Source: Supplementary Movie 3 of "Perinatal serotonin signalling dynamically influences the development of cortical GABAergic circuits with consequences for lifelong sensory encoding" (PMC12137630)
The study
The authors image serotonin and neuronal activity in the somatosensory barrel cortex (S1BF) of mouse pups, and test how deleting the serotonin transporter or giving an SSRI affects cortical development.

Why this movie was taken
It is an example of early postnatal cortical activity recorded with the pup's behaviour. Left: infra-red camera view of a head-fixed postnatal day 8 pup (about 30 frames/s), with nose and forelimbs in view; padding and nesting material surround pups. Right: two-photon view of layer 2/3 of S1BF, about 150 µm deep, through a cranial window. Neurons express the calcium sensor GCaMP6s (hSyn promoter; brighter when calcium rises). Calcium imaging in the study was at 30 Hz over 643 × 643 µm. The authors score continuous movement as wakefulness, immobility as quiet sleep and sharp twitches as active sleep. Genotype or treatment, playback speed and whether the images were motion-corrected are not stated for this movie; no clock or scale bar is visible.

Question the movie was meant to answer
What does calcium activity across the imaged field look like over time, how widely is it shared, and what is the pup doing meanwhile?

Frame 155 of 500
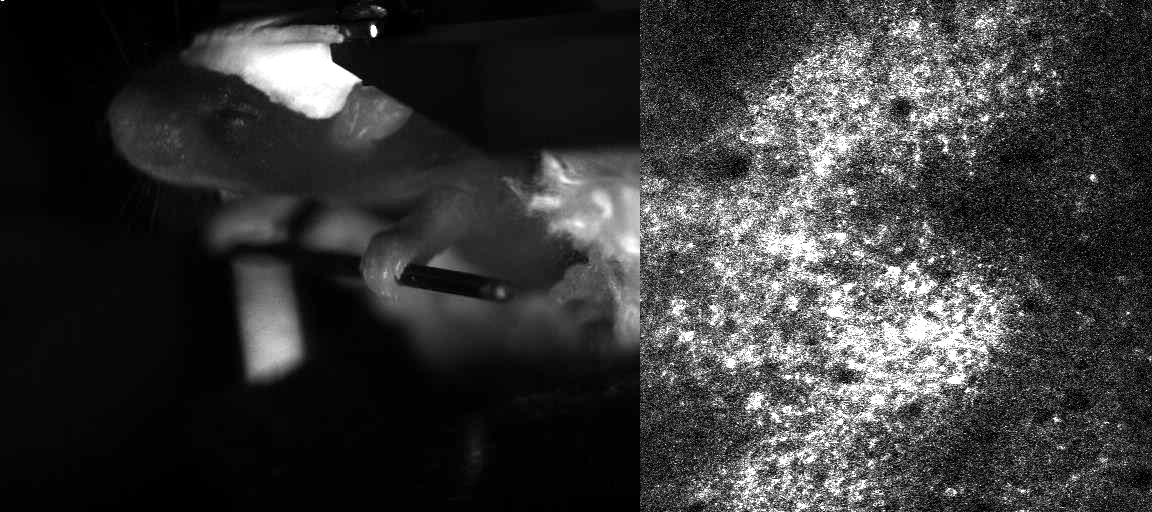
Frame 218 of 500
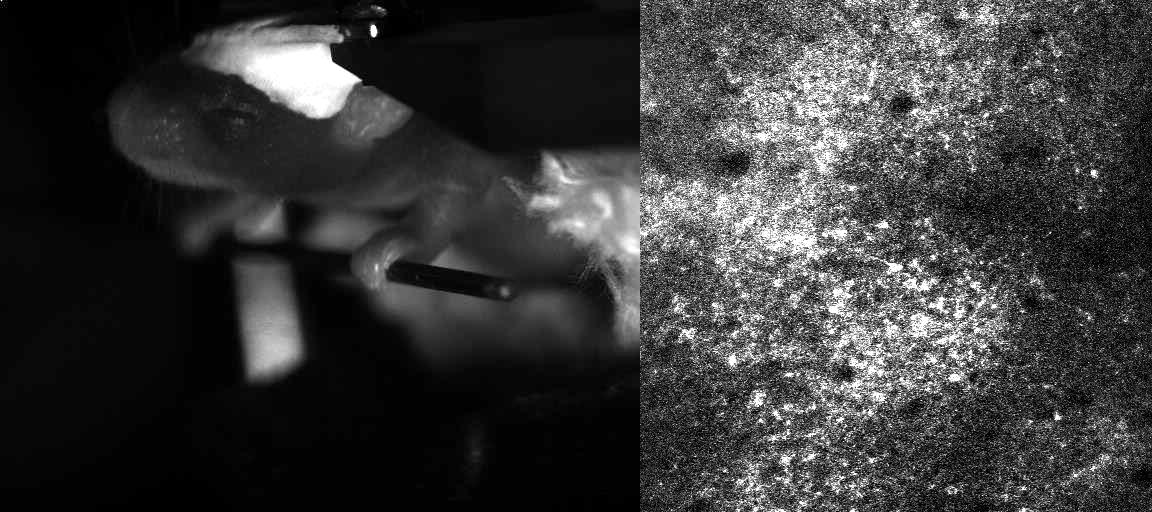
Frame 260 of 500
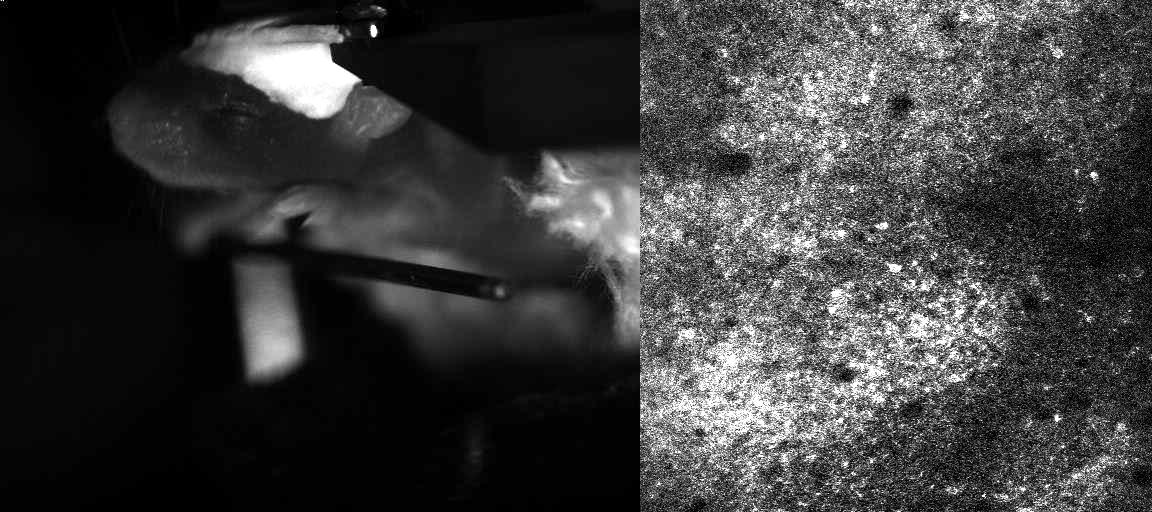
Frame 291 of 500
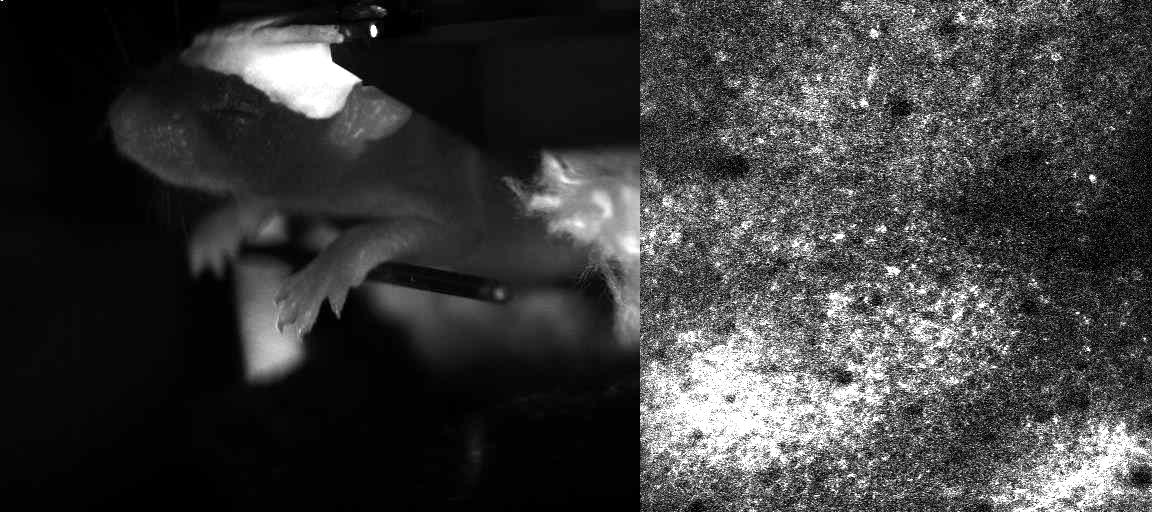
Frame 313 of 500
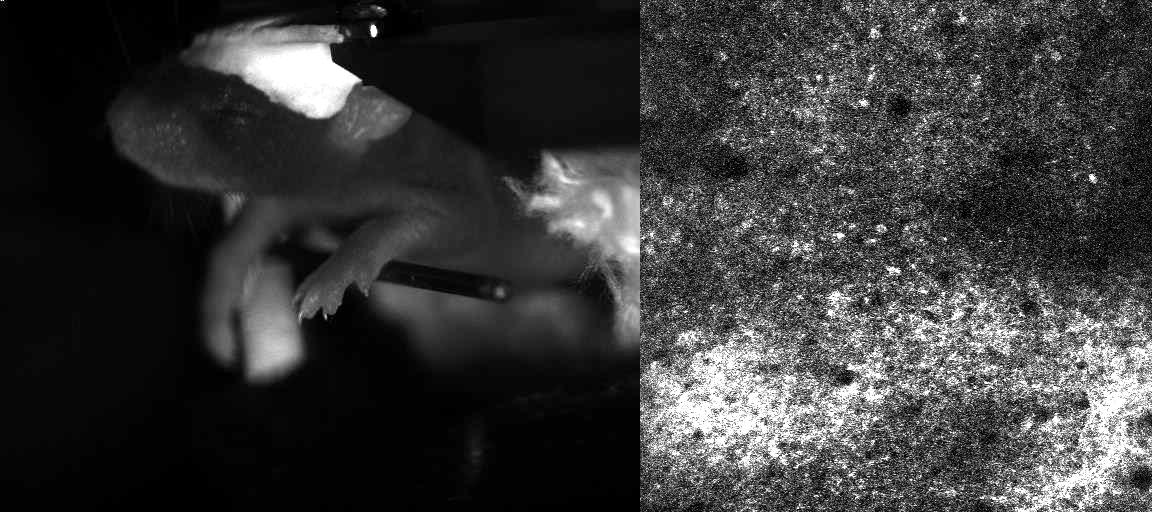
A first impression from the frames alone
The same tissue leaves bright cell bodies after its first activation but mostly grain after its second. After the first recruitment, about 143-243, many large soma-sized spots stand out as neuropil fades, including a prominent one in the flank. Overlapping tissue is re-ignited from 252; as it fades from about 328 to 457 it shows fine grain and a few compact spots, and that prominent cell is no longer evident. So the slow-somatic-clearance idea in the notes cannot be a fixed property of this tissue as imaged. Either the second event was carried mainly by axons and dendrites, with cell bodies spiking less (perhaps held by inhibition), or the focal plane moved. The softening of spots near 252-260 makes an axial shift a serious alternative, although the dark vessel-like gaps stay recognisable.

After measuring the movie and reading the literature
Second wave lights different cells, not grain
In one recording of newborn mouse cortex, a patch activated twice within seconds showed bright cell-sized spots after both activations, but only about a third to two fifths of the first spots came back, so the apparent loss of cells was a viewing effect while the change of spots is real but not fully explained.

The decisive test, tracking focus against a z-stack or static marker, cannot be run on this movie. What follows is one movie of one pup.

The claim was that one piece of barrel cortex leaves bright cell bodies after its first activation but mostly grain after its second, as if the second wave ran in axons and dendrites.

The two activations are real: the left core goes from 36 to 98 grey levels, down to 71, up to 215, then fades. The loss of cell bodies is not. Single stills are noisy, the image wanders by about 12 um, and the second fade is dim. Aligned and averaged, frames 362-392 show 129 soma-sized spots against 115 in the first fade. At equal regional brightness, soma-scale contrast is 0.161 against 0.182. That 12% fall, and a later fall in the share of wide spots from 42% to 23%, are the real core of the reader's impression.

The prominent flank cell does not vanish. It is there before either event, is swallowed at frames 267-283 as its surroundings reach the display ceiling, and is re-found in place from about 347, though less conspicuous than before. The softening near 252-260 is added background: absolute spot contrast stays near 15-16 while the mean nearly doubles.

What changes is which spots are bright. In tissue strongly lit both times, 26 of 74 first-fade spots recur. In tissue lit once, 118 of 188 recur over the same interval. Split halves of one fade share 85-87%. The map in twice-lit tissue has already changed by frames 300-315 (correlation 0.65 against 0.90 where not re-lit), before the sideways jump at 328-352, and then stays flat. This favours different cells being active over a moved plane, about 70 to 25.

Several results count against certainty. Tissue that was not re-lit still loses 70 of 188 spots. A right-edge zone resembles its early self late (0.82) more than in the middle (0.70), as a small focal excursion would produce.

Movie 2, the same field, also leaves soma-sized spots after a patch fades, with different spots in two events, though these are centred differently.

In the passages and figures opened, the paper averages and counts events; it does not compare cells between successive events. Partial membership of events is standard in developing cortex. The stated finding is mainly a viewing artefact; the change of spots is a modest, unexplained residue.

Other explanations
1) Axial shift: about 25% as main cause of turnover, likely a minor one. For: lateral wander of 12 um, right-edge early-late match 0.82 vs 0.70, 37% spot loss where nothing re-lit. Against: timing and place follow re-ignition; baseline-bright spots are re-found equally in fade 1 (51%) and fade 2 (55%); flank cell returns in place. Void depth is unchanged but is a weak focus gauge.
2) Second event in axons/dendrites with silent or inhibited cell bodies: under 5% as stated. Against: 129 soma-sized peaks, soma contrast about 88% of fade 1. For a weaker form: soma/grain 1.64 to 1.50 at matched mean.
3) Saturation and neuropil veil: shown for about frames 260-320; accounts for the apparent disappearance at the second peak.
4) Bleaching: unlikely; regional level is 45.8 at 490 vs 37.5 at start.
5) Partial overlap of two territories: contributes in the left core (98 vs 215), but turnover persists in strongly twice-lit tissue (26 of 74).
6) Fibres or grouped processes counted as cells: possible; peaks are defined by size only.

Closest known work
Nearest: PMC6775252 (opened, passages). Developing mouse visual cortex: events with 20-80% or >80% of cells active. Same: membership is partial in many events, so turnover is expected. Differs: V1, OGB; passages read do not compare the same spots in back-to-back events in one patch. Left as possibly new: 26 of 74 recurring in tissue re-lit within seconds, in one pup.
PMC6338468 (opened, passages): striatal neuropil rises before somata and decays faster (2.32 vs 4.35 s). Same: spots emerge as glow clears. Differs: one cell type, one-photon endoscope.
PMC5519560 (opened, passages): neuropil and somatic responses dissociate, and neuropil contaminates somata. Differs: adult-style V1 visual responses.
PMC7318612 (opened, passages): axial shifts of several microns give false intensity changes in behaving mice; supports the main rival.
PMC8528153, PMC5780442: title and opening only.

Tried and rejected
Unaligned block correlations (0.15-0.25 late) reflected lateral drift; aligned they are 0.67-0.74, so not a lost plane. Void depth and area: no clear change, but voids are too wide to sense a few microns. Right-edge cells as static markers: many change with activity, only suggestive. Left-core sharing (7 of 32) was dropped as headline because first recruitment there was weak; replaced by the strongly twice-lit test. Fade-2-only brightness gain demoted as partly circular. Flank-cell contrast near the peak is clipped. First alignment script failed. Fade windows differ in length (51 vs 31 frames), a small bias.

